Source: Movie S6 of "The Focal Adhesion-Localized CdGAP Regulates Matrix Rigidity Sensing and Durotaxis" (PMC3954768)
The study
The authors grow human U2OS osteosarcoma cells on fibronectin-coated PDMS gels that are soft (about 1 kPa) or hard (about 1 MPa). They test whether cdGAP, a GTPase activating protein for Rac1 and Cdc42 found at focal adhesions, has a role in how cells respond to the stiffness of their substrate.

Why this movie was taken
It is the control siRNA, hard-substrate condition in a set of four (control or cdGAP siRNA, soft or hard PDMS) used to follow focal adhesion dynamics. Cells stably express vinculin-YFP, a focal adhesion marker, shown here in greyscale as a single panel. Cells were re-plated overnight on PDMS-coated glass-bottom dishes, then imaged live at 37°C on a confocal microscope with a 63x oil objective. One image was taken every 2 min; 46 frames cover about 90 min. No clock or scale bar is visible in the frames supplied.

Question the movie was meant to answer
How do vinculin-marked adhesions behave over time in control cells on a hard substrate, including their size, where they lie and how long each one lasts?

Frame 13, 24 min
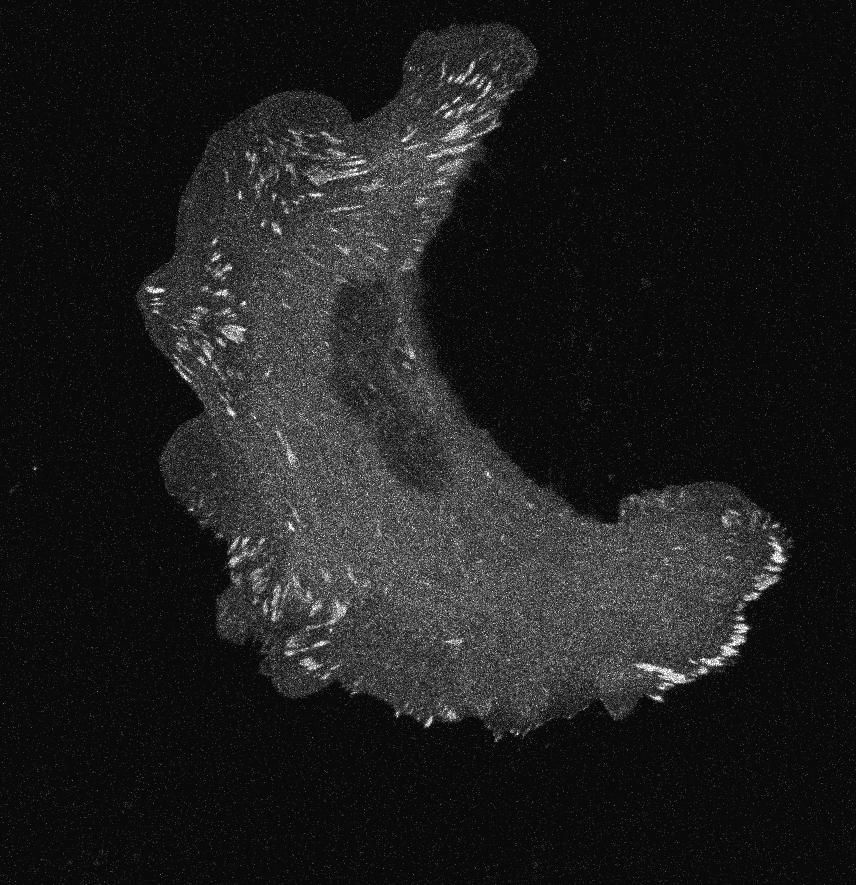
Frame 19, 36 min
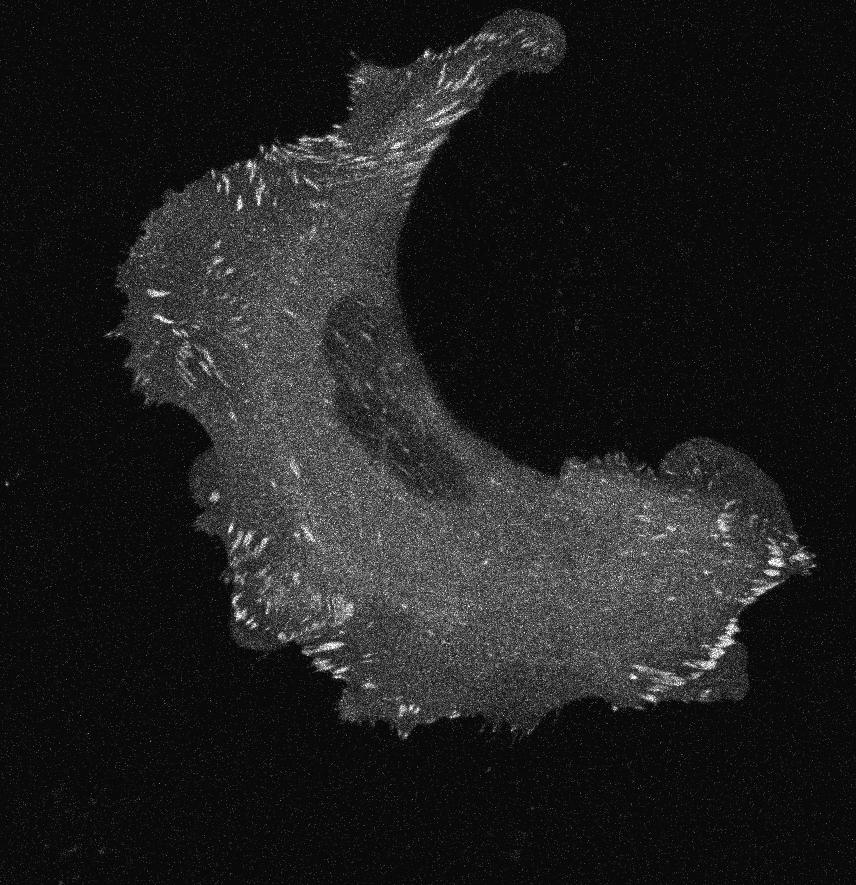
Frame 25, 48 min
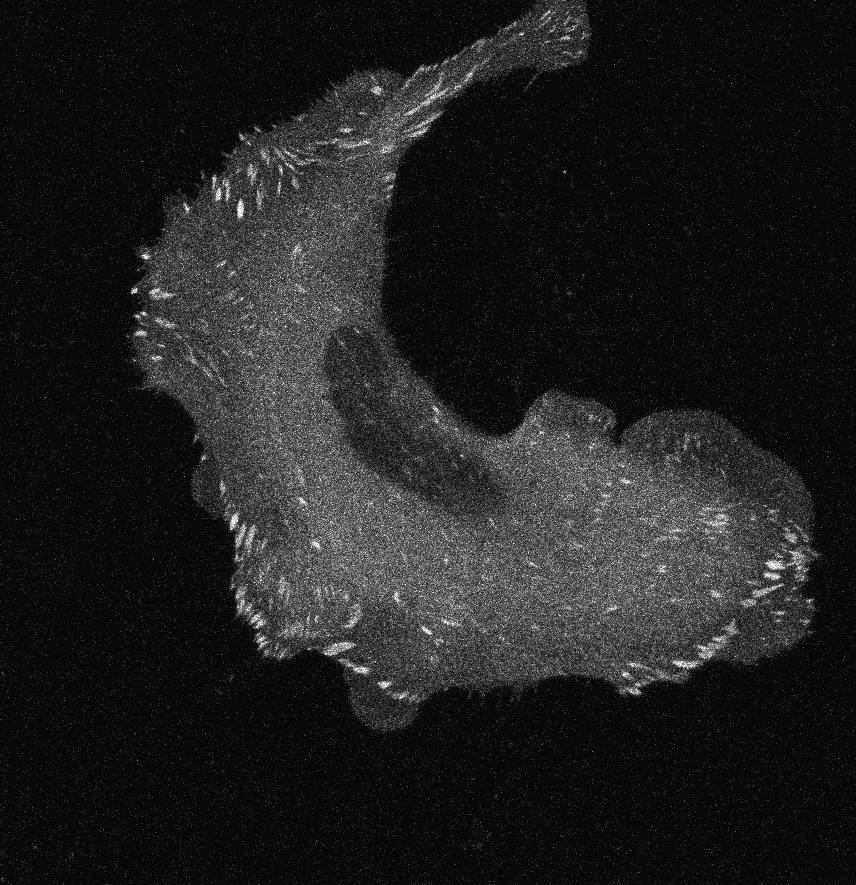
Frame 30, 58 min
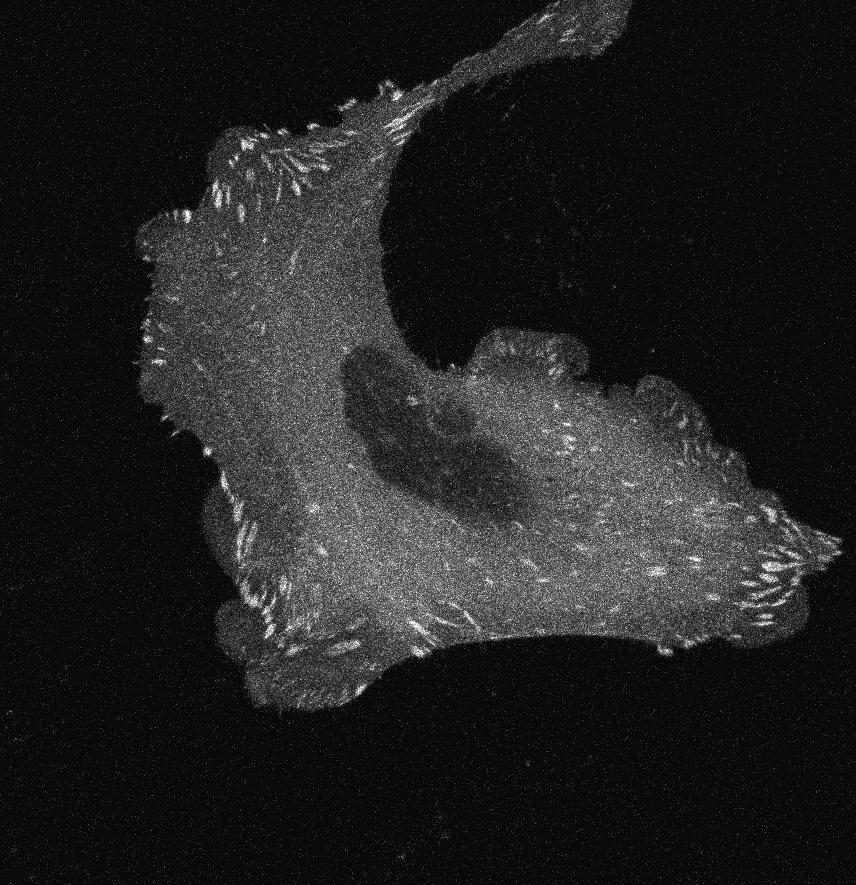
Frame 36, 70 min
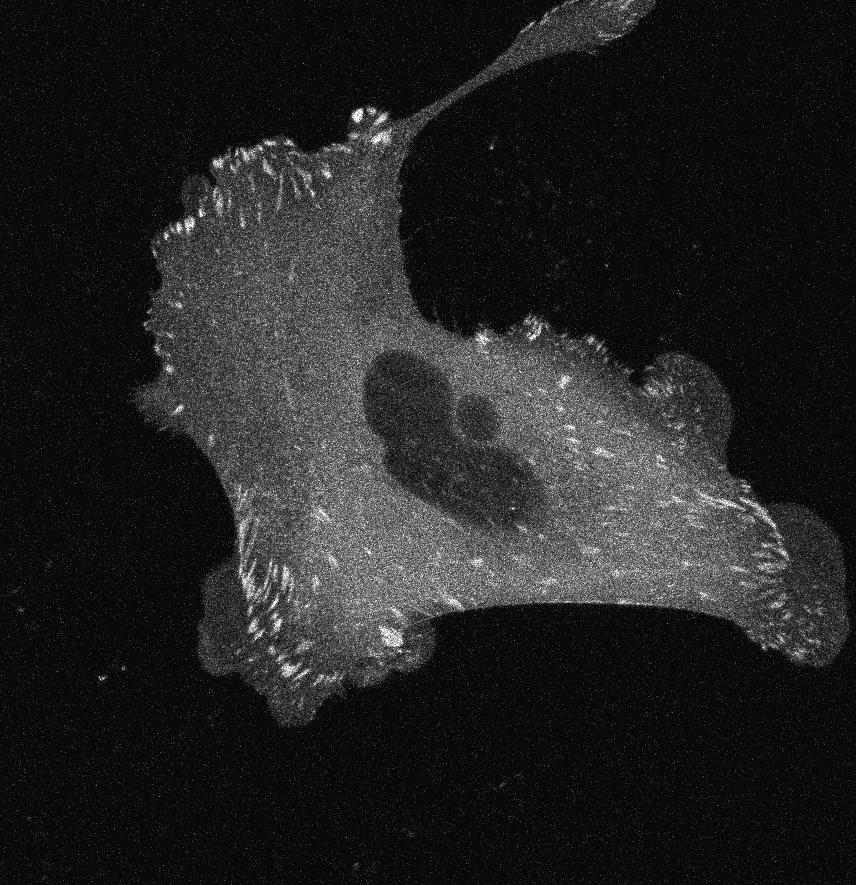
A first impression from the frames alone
The lower-left corner repeatedly launches rounded protrusions that travel up the flank in the same direction. Seen: a rounded, vinculin-poor bulge appears above the lower-left adhesion cluster at about 14 min, climbs the flank and merges with the shoulder by about 32 min. Similar bulges are visible on the lower or middle flank near 36-42, 46-54, 58-66, 68-76 and 82-90 min. Each visible climb goes from corner to shoulder, and I saw none returning. New bulges appear roughly every 10-20 min, and a new one often starts as the previous one dies. Established: lateral actin and Rac waves occur in other spreading cells. Inference: the adhesion-dense corner may act as a local pacemaker, with a recovering zone behind each wave enforcing one-way travel. The notes describe the sideways movement but not the shared source, constant direction or approximate rhythm. This matters here because cdGAP, a Rac1/Cdc42 inactivator at adhesions, could set the refractory time.

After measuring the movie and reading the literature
Bulges repeatedly climb one flank of a cell
In one human bone-cancer cell on a stiff surface, five rounded bulges of the cell edge were followed climbing the same stretch of flank, but bulges elsewhere on the edge sometimes ran the other way, some came from beyond the corner, and no reliable rhythm was found.

What could not be tested comes first: there is one control-hard vinculin cell, no actin or Rac1 channel, and no usable cdGAP match, so any cause is untested.

The cell is a crescent with an adhesion-dense lower-left corner. Between that corner and the left shoulder, its convex flank puts out smooth, vinculin-poor, rounded bulges. I segmented all 46 frames, unwrapped the outline and measured edge velocity.

The core observation holds on the lower flank. Edge velocity matches itself best when shifted up-flank by 32, 72 and 96 px after one, two and three frames. This survives five mask settings, and debris outside the cell is still. No frame shuffle in 1,000 matched the asymmetry. Five climbs were followed; counting every flank track, 7 run up and 2 down at the most inclusive of the thresholds first used, and 5 to 1 at a stricter one.

Four parts of the reader's account fail or weaken. The corner is not the sole source: a bottom-edge bulge at frames 23-29 rounds it as a flank bulge appears above, and from frame 34 the corner region sends a bulge the other way. Travel is not one-way everywhere: the shoulder bulge descends at frames 12-15, meets the climbing bulge, and the merged bulge dies mid-flank. The launch zone, 141-170 px above the corner in four of five climbs, moves when the threshold changes. The rhythm is loose: outward peaks average 10 min apart at the launch position, but the autocorrelation there does not beat noise (p 0.15), and other positions disagree.

The best account is ordinary lateral protrusion waves on an excitable edge. Retraction behind each bulge and loss of both bulges on meeting fit a refractory tail, but that is inference from one collision in one cell. A clockwise bias with the corner as relay, or the shape of the bay between two adhesion-rich corners, could also set direction. Nothing here shows that adhesions, Rac1 or cdGAP set timing.

None of three other movies repeated the train. S8 has one lateral spread, S5 is a weak negative, and S7 could not be measured.

The source paper plots contours and mean membrane velocity but, in the passages and figures read, not travelling bulges. Circumferential waves, bulges moving in different directions, excitable refractory behaviour and cycles of about 10-12 min are already in print. What is left is a modest new case: repeated same-direction climbs on one flank of one U2OS cell, with a possible launch zone beside its adhesion-rich corner.

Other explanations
1. Independent bulges at scattered sites. Against: lagged correlations shift steadily by 32, 72 and 96 px and single bulges are followed by eye. About 5%.
2. A clockwise bias or wave around the cell, with the corner as a relay. For: the frames 23-34 bulge passes from bottom edge to corner, followed by a flank bulge; clockwise tracks outnumber others 16 to 7 at threshold 8. Against: 6 to 5 at threshold 14; most flank climbs have no clear feeder; shoulder and bottom-edge directions change; and a quiet concave stretch interrupts the path. Relay for some events about 40%; full rotation about 5%.
3. Geometry: protrusion fills the concave bay between two adhesion-rich convex corners, so direction follows shape or tension. Not excluded; about 25%, and compatible with waves.
4. Blebs rather than lamellipodia. The rounded outline allows it. Against: they last several frames, travel, and leave small vinculin spots and spiky retracting edges. No actin channel. About 5%.
5. Drift or segmentation artefact. Excluded.

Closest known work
PMC3914813 (opened, passages read), nearest. Same: transient lamellipodia as an excitable medium with a refractory period; cites lateral waves around spreading cells (Doebereiner 2006), bulges splitting and travelling in different directions (Machacek and Danuser), and protrusion cycles of about 10-12 min in epithelial cells. Differs: no U2OS or vinculin, and no launch zone beside an adhesion-rich corner. Left as new: only the repeated same-direction climbs on one flank of one U2OS cell and a possible launch zone.

PMC7380942 (opened, passages read): propagating RhoA/Rac1 waves in MDA-MB-231, running front to rear and read from biosensors.

Abstract only, not opened: PMC3305346, faster curvature waves in Dictyostelium; PMC3206032, ventral adhesive F-actin waves; PMC11378911, excitable Rho in endothelial retractions.

PMC3542403, a review of travelling actin waves, could not be opened.

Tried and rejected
Drift, mask threshold and frame order do not explain the travel. Rejected: the corner as sole source; one-way travel along the whole edge. A clock is not supported: at the launch position autocorrelation p is 0.15, and positions disagree. The launch zone is downgraded because it shifts with threshold. The cdGAP comparison was abandoned: S7 overlaps other cells, S8 changes shape and leaves the field. The polar kymograph of S5 is a weak negative. Phase movies (one image per 10 min) were not opened, being too slow. No speed in micrometres is given because the movie has no scale.

